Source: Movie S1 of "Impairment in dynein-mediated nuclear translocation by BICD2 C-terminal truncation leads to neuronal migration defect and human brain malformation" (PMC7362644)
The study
The authors found a BICD2 variant (K775X) in a patient with a brain malformation. They put wild-type or mutant BicD2, with GFP, into cells of the embryonic mouse cortex by in utero electroporation at E14.5, and examine how the cells behave in the developing brain.

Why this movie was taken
It is the wild-type BicD2 condition (label "WT"), the comparison for a matching movie of K775X cells. It is live imaging of a cultured coronal brain slice (350 µm thick), in the intermediate zone. Green is GFP, which fills electroporated cells; there is no separate marker for nucleus or centrosome. Single narrow panel. The caption calls the cell a neural progenitor, while the text speaks of migrating neurons; the caption gives E16.5, while the text gives slicing at E17.5 or imaging 2.5 days after electroporation. The printed clock (min:s) runs from 00:00 to 195:00 over 40 frames, about 5 min apart. Scale bar 5 µm. The orientation of the strip is not stated.

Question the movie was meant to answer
Do GFP-positive cells expressing wild-type BicD2 change position or shape over time, and if so, in what direction and how steadily?

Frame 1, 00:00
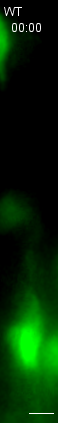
The cells here are in the intermediate zone of the embryonic cortex, the territory newborn neurons cross between the germinal layer near the ventricle and the cortical plate. From other work, neurons here pass from a multipolar to a bipolar form, extend a leading process, and then pull the nucleus after it in steps. BicD2 is an adaptor that links dynein and dynactin to cargo. In radial glial progenitors it reaches the nuclear envelope through the nucleoporin RanBP2, whereas in postmitotic migrating neurons it does so through the LINC-complex protein Nesprin-2 (PMC10022797), so dynein can draw the nucleus toward the centrosome. This movie asks how cells given extra wild-type BicD2 behave, as the baseline for K775X.

The main cell already looks polarised: its GFP-filled soma is elongated, with a bright core roughly 5 by 8 µm, and one end tapers into a faint process aligned with the strip's long axis. That process is probably a leading process, which would predict soma movement toward the tapered end, but a trailing process is also possible, and one frame shows no motion. Other labelled cells lie beside it and farther along the strip, some dim and probably out of focus. GFP saturates the middle of the soma, so nucleus and centrosome cannot be distinguished, and the pial direction is unknown.

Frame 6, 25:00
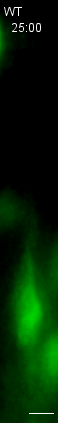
The main cell moves its soma toward its tapered end, which supports reading that process as a leading process. The advance comes as a step. Through 10:00 the rear and core each gain only about 1 µm while GFP-filled cytoplasm builds up at the base of the process. By 15:00 the widest part of the soma has shifted forward, and the rear follows by 20:00, ending about 5–6 µm ahead of its start. From 20:00 to 25:00 the cell pauses. The dim cell ahead stays put and the neighbour beside it shows no matching advance, so slice drift is unlikely.

In locomoting cortical neurons, cytoplasm first swells at the base of the leading process, and the nucleus then stretches and moves into it; myosin II is needed for that nuclear movement (PMC5532600). Dynein is thought to pull the nucleus through the LINC complex, while rear actomyosin pushes it in interneurons but not in every neuron type (PMC7490296). That order fits here, with BicD2 probably helping couple dynein to the nucleus, but the nucleus is unmarked. The soma also dims and becomes spindle-shaped. The neighbour dims with it, so a focus shift probably explains much of the dimming, and intensity alone says little.

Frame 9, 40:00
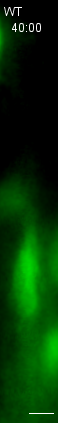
The main cell takes a second step in the same direction, so its forward movement is now repeated. Cytoplasm again leads: by 30:00 the base of the leading process thickens while the rear hardly moves, and by 35:00 the front has filled and the rear starts to draw in. By 40:00 the bright core has advanced about 8–9 µm, most of it in the last 5 minutes, but the rear has gained only about 5 µm. The bright soma is therefore stretched, from about 9 to 13 µm long.

This order fits a swelling forming ahead of the nucleus and dynein then pulling the nucleus into it, probably with BicD2's help, before the rear has fully followed. The nucleus remains unmarked, so this is inferred. The process also shows farther ahead, through growth, filling with GFP or better focus.

The dim cell ahead and the neighbour behind shift about 1.5–2 µm the same way, so slight drift may contribute, but it cannot account for the whole step.

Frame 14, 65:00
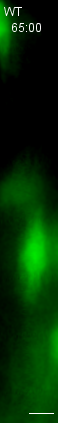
The main cell mainly lets its rear catch up, completing the last step, while its core slows down. The bright rear advances about 7 µm, mostly by 50:00, and the stretched soma shortens from about 13 to 9 µm. The core gains only about 3–4 µm, most of it by 50:00, followed by slow creep. At 60:00–65:00 the labelled cells shift sideways and slightly forward together, which is probably slice drift, so relative positions are the safer measure; relative to the dim cell ahead and the neighbour behind, the core gains about 2.5–3 µm.

The soma also redistributes its contents: GFP gathers in a compact middle and front, and the rear thins to a dim tail whose own end advances about 4 µm. Cytoplasm, perhaps with the nucleus, probably leaves the rear faster than the membrane there retracts. Rear contraction, tension along the leading process or release of rear adhesions could each draw it in, but none is visible, and the thinning and brightening may partly reflect a focus change.

Movement is thus persistent in direction but uneven in speed, with no reversal so far.

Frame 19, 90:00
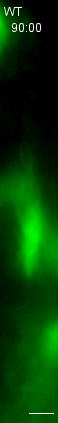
The main cell pauses, refills its front and then steps forward again. Its core does not advance through 75:00, while the last of the dim tail is slowly drawn in, leaving a compact soma with a sharper rear by 80:00. From 80:00 to 85:00 the front fills and gains about 2 µm while the core gains about 1–2 µm. By 90:00 the core then moves about 2.5–3 µm, and the front reaches the near edge of the dim cell ahead, with the core still several µm behind that cell. Labelled neighbours shift only about 1 µm or less, so drift explains little of this.

Retraction of the old tail probably finishes the previous step. The new step again begins with cytoplasm at the base of the leading process, so a swelling still comes before the main core movement. Dynein, with BicD2's help, may then pull the nucleus into it while contraction at the rear assists. Neither is visible, so the two forces cannot be separated. The whole field brightens at 80:00 and overlap with the dim cell adds signal at the front, so the size of the swelling is uncertain.

A faint leading process now reaches some 20 µm or more beyond the core, in line with travel. Neighbouring cells also brighten, so better focus may partly reveal it rather than new growth.

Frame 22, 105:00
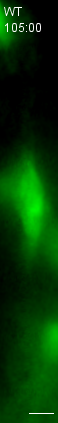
The main cell keeps advancing without a pause and speeds up. Its bright core moves about 1–2 µm by 95:00, about 2 µm more by 100:00 and 2.5–3.5 µm in the final 5 minutes. The rear keeps pace, gaining about 6 µm overall and leaving only a faint tail. The core draws well clear of the dim cell at one side, and the front half of the soma comes level with the dim cell ahead on the opposite side. These cells and the neighbour behind shift only about 1 µm or less, so this is real migration.

The front half fills strongly by 105:00, while the brightest part is still toward the rear, so cytoplasm again spreads ahead of the core, although overlapping signal from the dim cell ahead may exaggerate its width. Dynein, probably aided by BicD2, may be drawing the unmarked nucleus into this swelling while actomyosin contracts the rear. Front and rear advance nearly together, which suggests the two forces are well coordinated here, but neither is visible.

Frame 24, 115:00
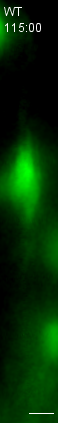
The main cell keeps up its fast run in the same direction, and its rear now catches up. Its brightest region advances roughly 3–4 µm in each 5-minute interval, drawing level with the dim cell alongside by 110:00 and passing it by about 2.5 µm at 115:00. The bright rear gains more, about 7–8 µm, while the front gains about 4 µm, so the bright soma shortens from about 10 to 7 µm. The neighbour behind shifts only about 0.5 µm, so drift explains very little.

By 115:00 GFP is concentrated in a compact forward body with a tapered rear. The same stretch and shortening followed the step that peaked at 40:00, so the cell seems to repeat one cycle: front and core advance, then the rear is drawn in. Actomyosin contraction probably helps squeeze the rear while dynein, with BicD2's help, pulls the unmarked nucleus, but the movie identifies neither force.

A faint leading process remains aligned with travel. Its reappearance and the brighter core at 115:00 may partly reflect focus, since the cell dimmed at 110:00.

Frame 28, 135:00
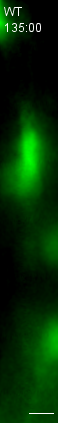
The main cell ends its fast run, slows almost to a pause, then takes another step in the same direction. Its bright core gains only about 1 µm by 120:00 and almost nothing by 125:00, then roughly 1.5–2 µm in each of the next two intervals. It moves past the dim cell alongside, which barely shifts, so this is migration rather than drift.

GFP-filled cytoplasm again leads: the base of the leading process broadens at 125:00 while the core is nearly still, and the core then stretches into this space as a narrow column. A swelling ahead of the nucleus, followed by dynein pulling with BicD2's help, would fit, but the unmarked nucleus may not match the bright column.

The rear tail fades and seems to draw in by 135:00, probably through actomyosin contraction, although the dim cell's overlapping signal hides the true rear edge. The neighbour behind shifts briefly at 130:00 and returns, so it shows no sustained migration.

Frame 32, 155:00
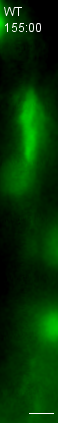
The main cell keeps moving the same way, mainly by extending its front and shifting its contents forward. Its bright core gains about 2 µm by 140:00, then nearly stalls, while GFP-filled cytoplasm fills the base of the leading process and the front advances about 7 µm. By 150:00 the front is almost as bright as the core, and by 155:00 the widest part lies in the front half, with a narrow rear behind. The visible rear gains only about 3 µm, mostly by 145:00, and separates from the stationary dim cell alongside.

This fits a swelling that forms first and that the nucleus then enters, with dynein and BicD2 probably pulling. The nucleus could still lie in the narrower rear half, however, and the dimmer, spread-out signal may partly reflect focus.

The neighbour behind becomes rounder and lies about 3 µm farther forward, mostly by 145:00. It took the same round, forward appearance for one frame at 130:00 and then went back to its elongated form, so a small change of focal plane through this cell explains the change at least as well as a step of its own. Both dim cells stay put, and the strip's edge cuts the neighbour off.

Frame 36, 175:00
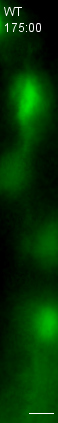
The main cell resolves its stretched shape into another forward step as its rear catches up with the front it filled earlier. The tip gains about 1 µm by 160:00 and the rear only slightly more. Between 160:00 and 170:00 the bright rear then jumps about 8 µm while the tip gains about 2 µm, so the GFP-rich body shifts forward about 5 µm and halves in length, from about 12 to 6 µm, leaving a dim tail. By 175:00 it has paused. The labelled cells behind shift only about 1 µm forward, so drift explains little of this; the later sideways shift is shared and is probably slice movement.

The narrow rear half empties into the wider front, so if the nucleus was still in the rear at 155:00, it has probably now moved forward. Dynein, with BicD2's help, may have pulled it while actomyosin squeezed the rear, but neither is visible. The persistent tail suggests that the soma contents advanced before the rear membrane fully retracted. The broader, brighter soma may partly reflect focus.

The neighbour behind makes no further clear advance.

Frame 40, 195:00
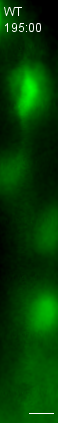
The main cell largely pauses and consolidates its shape after its last step. Its soma stays compact and gains only about 1.5–2 µm, gradually. Two labelled cells behind shift forward by a similar amount or slightly more, but the nearest dim cell does not, so this small gain cannot be separated confidently from slice movement. The tail fades from 185:00, probably as actomyosin draws in the rear, although its faint persistence and the broader glow around the soma could reflect focus. No new swelling clearly leads the soma, and the faint leading process still points the same way.

Across the movie, this wild-type BicD2 cell has advanced about 50 µm, or roughly 43 µm relative to the dim cell it passed, in steps and pauses with no sustained reversal. It is directionally persistent but unsteady in speed. Repeated dynein pulling on the nucleus, with BicD2's help, fits but remains inferred. The pial direction is unmarked, and K775X cells are needed to judge BicD2's role.

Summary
In the embryonic cortex, newborn neurons extend a leading process and then bring the soma and nucleus after it. From other work, BicD2 couples dynein to the nuclear envelope of migrating neurons through Nesprin-2 (PMC10022797), and myosin II is also needed to move the nucleus (PMC5532600). In this movie, one GFP-filled cell is already polarised at 00:00 and follows its tapered process throughout. It moves in bouts: about 14 µm from 10:00 to 40:00, about 5 µm from 40:00 to 85:00, about 15 µm from 85:00 to 115:00, about 6 µm from 115:00 to 150:00, and about 9 µm from 150:00 to 170:00, then almost nothing. The soma stretches and shortens as it goes: its bright part is about 13 µm long at 40:00 and 9 µm by 65:00, 10 µm at 105:00 and 7 µm at 115:00, then 12 µm at 155:00 and 6 µm by 170:00.

The core advances about 50 µm in all, or about 43 µm relative to the dim cell it passes, an average of about 13 µm/h with bouts near 30 µm/h. Control neurons in other slice cultures averaged about 5–7 µm/h over longer periods (PMC3904877), so this may be an active stretch of a migrating cell. Motor action on the nucleus remains inferred.

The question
Yes: the main cell changes both position and shape. It moves one way along the strip, toward its leading process, without sustained reversal, but alternates steps, runs and pauses. Frames 00:00, 65:00, 105:00, 155:00 and 195:00 show it approaching, reaching and passing the dim cell. Labelled neighbours creep the same way by about 8–9 µm in total, probably mostly as shared slice drift, which cannot explain its travel. In the matching K775X movie, one cell's soma stays within about 3 µm along the strip over the same 195 minutes and ends within 1 µm of its start, even though a faint process extends ahead of it. The contrast is what failure to move the soma would look like.

The movie answers the question clearly for this cell, but only partly for wild-type cells generally: one cell per condition is followed. Pial direction, nuclear movement and BicD2's contribution cannot be judged without orientation, nuclear and centrosome markers, and more control and K775X cells.

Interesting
1. The cell repeats a stretch-and-shorten cycle. Its soma is longest at 40:00, around 105:00 and at 150:00–155:00, and each time the rear then gains about 7–8 µm while the front gains less. Steps about an hour apart could reflect alternating pulling at the front and release or contraction at the rear. Confidence is moderate: three cycles in one cell, with focus changes and overlap from the dim cell. Nuclear, centrosome and myosin II markers imaged every minute, with dynein or myosin inhibition, could test this.

2. The bright soma narrows from about 4 to 3 µm as it moves past the dim cell (by 130:00) and stays narrow to the end, well after it has left. A lasting change of shape or focal plane therefore fits better than brief squeezing through a tight space beside that cell. Confidence is low, because the width of a blurred GFP fill depends on focus. Three-dimensional imaging with nuclear and membrane labels could show whether the nucleus deforms.

3. Labelled neighbours barely travel while the main cell crosses the field. They may differ in maturation, cell type or BicD2 level, or be resting between bouts. The one apparent step, by the neighbour behind near 140:00, may be a focal-plane change, since it took and lost the same form at 130:00. Confidence is moderate that movement differs, low about why. Tracking many cells, then staining for stage markers and measuring BicD2, could distinguish these.

